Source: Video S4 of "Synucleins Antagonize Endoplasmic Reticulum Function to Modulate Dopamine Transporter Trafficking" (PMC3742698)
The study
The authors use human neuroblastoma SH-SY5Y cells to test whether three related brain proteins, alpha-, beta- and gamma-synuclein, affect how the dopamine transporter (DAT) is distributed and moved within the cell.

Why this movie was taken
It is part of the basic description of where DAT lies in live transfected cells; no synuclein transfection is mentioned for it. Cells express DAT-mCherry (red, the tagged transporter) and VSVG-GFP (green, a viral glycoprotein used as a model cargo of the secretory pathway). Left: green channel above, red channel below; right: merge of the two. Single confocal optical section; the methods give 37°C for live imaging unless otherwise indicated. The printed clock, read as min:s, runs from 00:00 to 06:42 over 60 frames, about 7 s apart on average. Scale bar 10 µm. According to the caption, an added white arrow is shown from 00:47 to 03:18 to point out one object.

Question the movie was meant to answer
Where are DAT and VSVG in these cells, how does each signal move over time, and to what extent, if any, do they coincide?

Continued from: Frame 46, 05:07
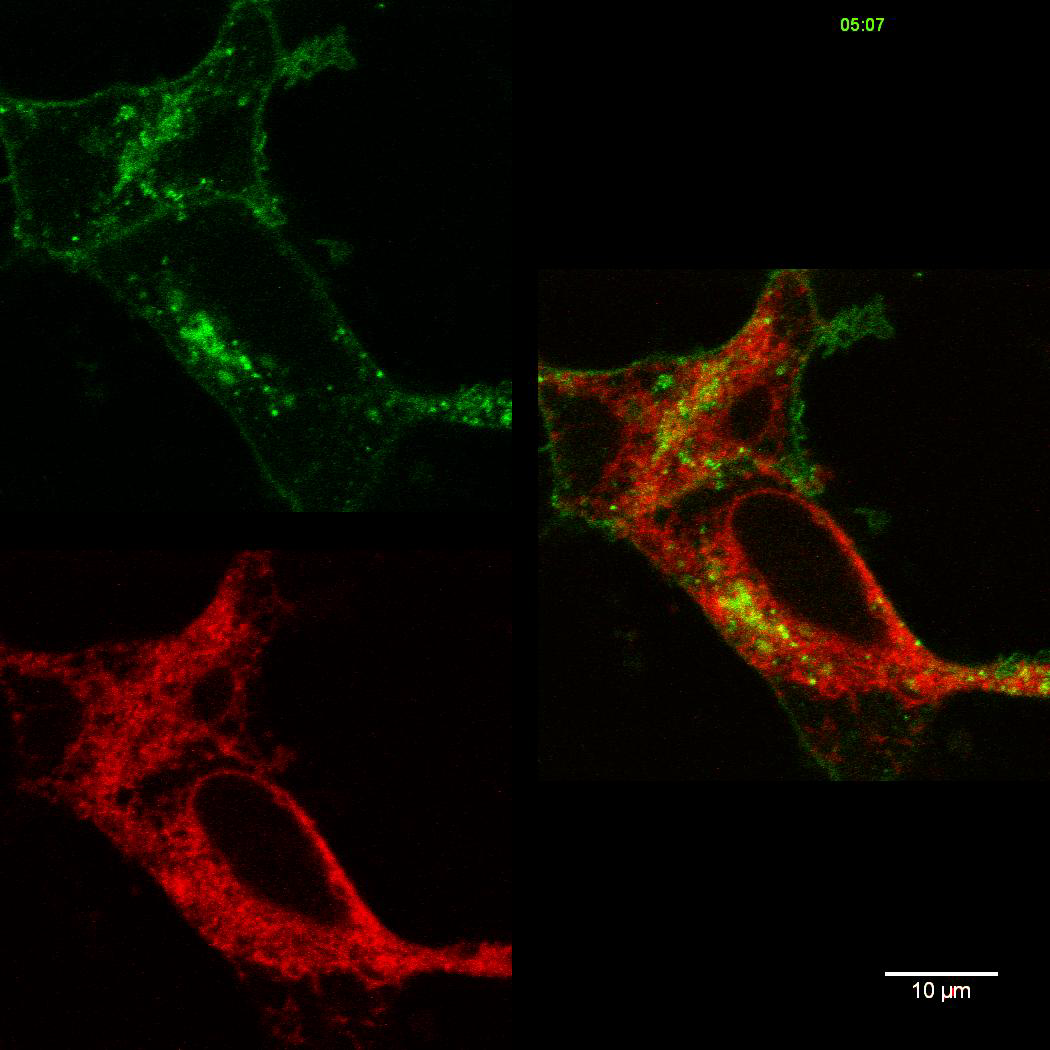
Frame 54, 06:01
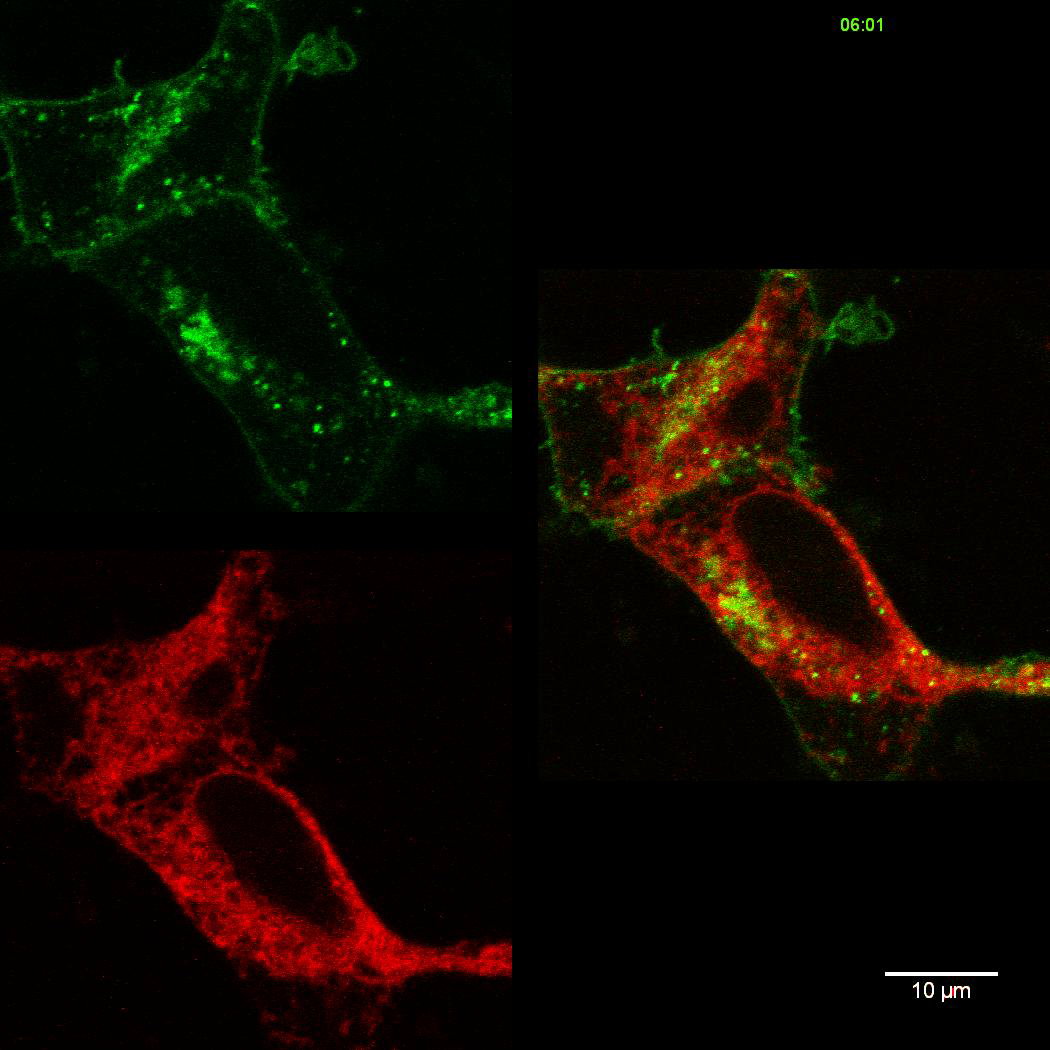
The lower cell brings a structure holding both proteins into its thin cytoplasm below the mesh. A DAT patch appears there at 05:14, at the end of a DAT strand reaching down from the mesh, while VSVG beside it is still dim; by 05:20 strong VSVG overlaps it. DAT at this site rises about fivefold over the sparse background and falls by 05:27 as the structure begins to shift, so dense surrounding ER cannot explain the overlap. Shared cargo is the simplest reading, although an ER tubule wrapped against a VSVG endosome would look similar. An elongated VSVG structure at the neurite base at 05:14 is a separate object, since it remains there while the other is bright at 05:20 and 05:27.

The structure stretches at 05:34, then compacts and has moved about 2 µm to the mesh margin by 05:55, where it stays. Its DAT becomes diffuse from 05:34 and is then lost against the mesh. DAT keeps its mesh, its nuclear rim and the loop near the neurite base.

A straight VSVG-marked filopodium rises from the clump beside the lower nucleus at 05:27 to 05:34 and is gone by 05:55, with the clump itself faded, while the upper cell extends a new one by 05:55 that persists, consistent with actin-driven turnover.

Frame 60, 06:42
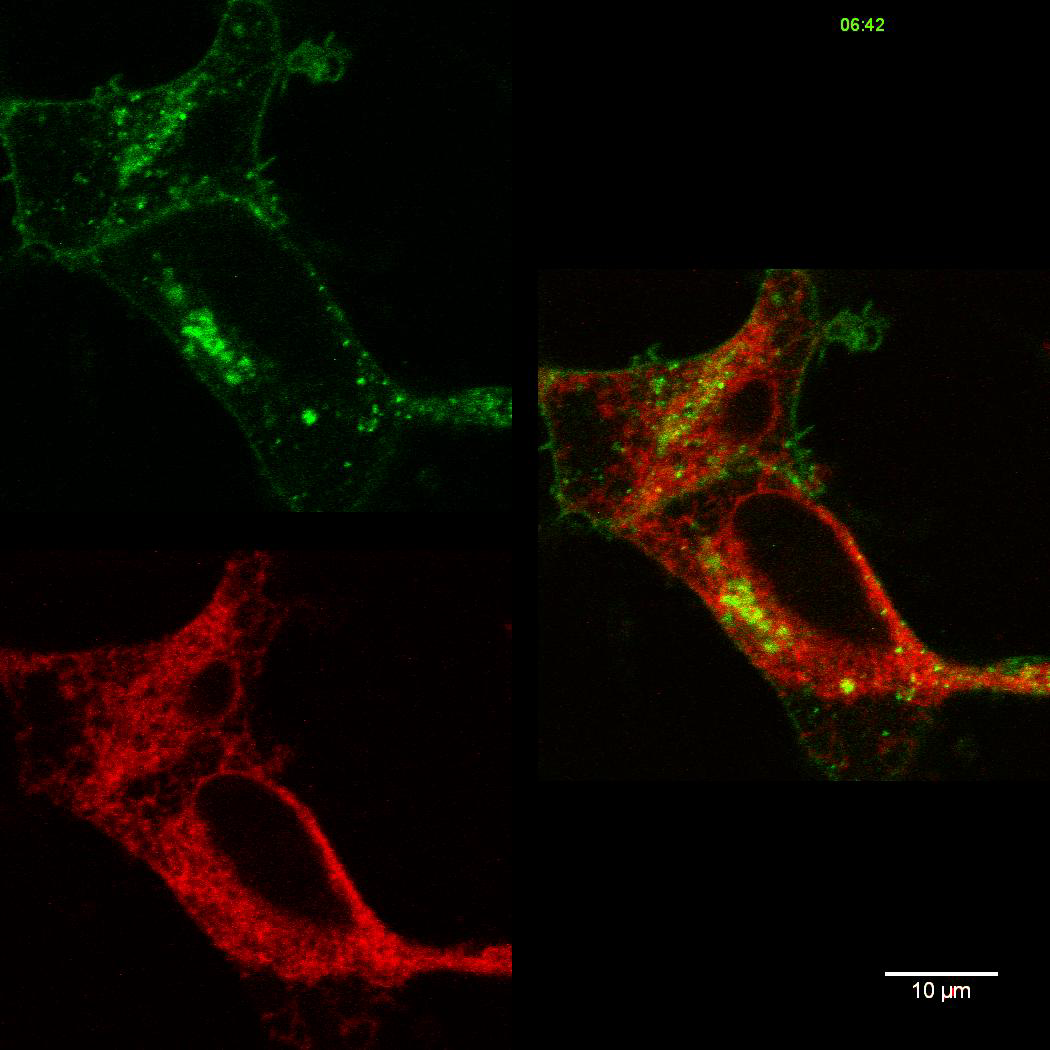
The lower cell again concentrates VSVG in one large body, while DAT stays in its ER-like mesh and nuclear rim. The body seen at the mesh margin at 06:01 gives way to scattered small puncta, then a bright one appears near the same site at 06:36 and is compact by 06:42. Puncta between it and the probable Golgi have thinned by then, so clustering or fusion is possible, but so is a body rising into the section, which would fit its sudden appearance.

The new body looks mixed in the merge, yet DAT does not rise as it arrives and forms no matching round spot. It may carry little DAT, or the dense mesh may hide it; it also shows that bright VSVG alone does not produce a DAT spot. The DAT loop near the neurite base narrows and has closed by 06:42, consistent with ER remodelling or defocus. VSVG puncta gather along the neurite base, and the upper cell's newest filopodium shortens by 06:42.

Over the whole movie, VSVG carriers or endosomes shuttle within seconds through a persistent DAT network. Overlap at the Golgi clusters and most small puncta is explained by proximity, but the first large body and the structure in the thin cytoplasm take a DAT patch with them, so a small pool of DAT probably shares these compartments.

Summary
These neuroblastoma cells hold DAT and VSVG mainly at different stages of one secretory system. DAT keeps an ER-like mesh and nuclear rim from 00:00 to 06:42, while its fine edge strands redraw within seconds to minutes; the arrowed strand, clear at 01:35, has largely faded by 02:16. VSVG marks the plasma membrane, persistent juxtanuclear clusters (probably Golgi) and puncta that redistribute between successive frames, probably as motor-driven carriers or endosomes.

A large VSVG body at the lower cell's neurite base is the main landmark, and a DAT patch moves with it. If it is one object, it shuttles locally until 01:49, moves about 4.5 µm into the soma by 02:23, pauses until about 02:57, and moves about 3 µm further by 03:11. It then jitters by about 1 µm until 04:12, after which a bright spot separates and the rest fades in place to 05:07. A second structure with both signals appears in the thin cytoplasm at 05:14 to 05:20, and another VSVG body at 06:36; their identity with the first is unproven. Meanwhile, the upper cell's VSVG-marked protrusion repeatedly reshapes, probably through actin turnover.

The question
The movie answers this largely. It shows location well: DAT occupies a mesh, nuclear rim and neurite, with little distinct surface outline, whereas VSVG occupies surface, juxtanuclear clusters and puncta (00:00, 03:18, 06:42). Their motion also differs: VSVG puncta relocate within seconds, while most DAT remodels within a persistent network. Coincidence is limited but real. At the Golgi clusters DAT is no brighter than nearby mesh, so that overlap is probably proximity. At the large body, DAT rises and falls as it arrives and leaves (00:13 to 00:27, 02:09, 03:04), and the same happens in DAT-poor cytoplasm at 05:14 to 05:27. The apparent separation at 01:08 is probably the body moving between the two channel readings. Equally bright Golgi spots and the last body lack a DAT rise, so signal leaking between channels is unlikely to explain this. Dense DAT signal, one optical section, 7 s sampling and no organelle markers prevent measuring the shared fraction or naming the compartment.

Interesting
1. DAT travels with the large VSVG body although it is not enriched at the Golgi clusters. The body may be an endosome or lysosome holding older protein of both kinds, rather than a new secretory carrier. I am fairly confident they move together, unsure of the compartment. Test with simultaneous two-channel imaging, Rab5/Rab7/Rab11 and lysosome markers, and single-label controls.

2. The large VSVG body pauses, shifts and reverses, then a bright spot leaves it and the remainder fades (04:12 to 05:07). Opposing motors with fission could do this, but so could overlapping structures or focus changes. I am moderately sure of the motion, unsure of fission. Test with fast volumetric imaging and nocodazole.

3. The upper cell's protrusion carries VSVG but only faint DAT, and changes from flap (00:00) to fingers (01:35), hook (03:18) and compact ruffle (05:07) while the soma outline changes little. Slow ER export of DAT could explain the contrast and local actin activity the reshaping. I am confident of both observations, less so of the causes. Test with surface biotinylation, synchronised ER release, an actin reporter and Arp2/3 or formin inhibitors.

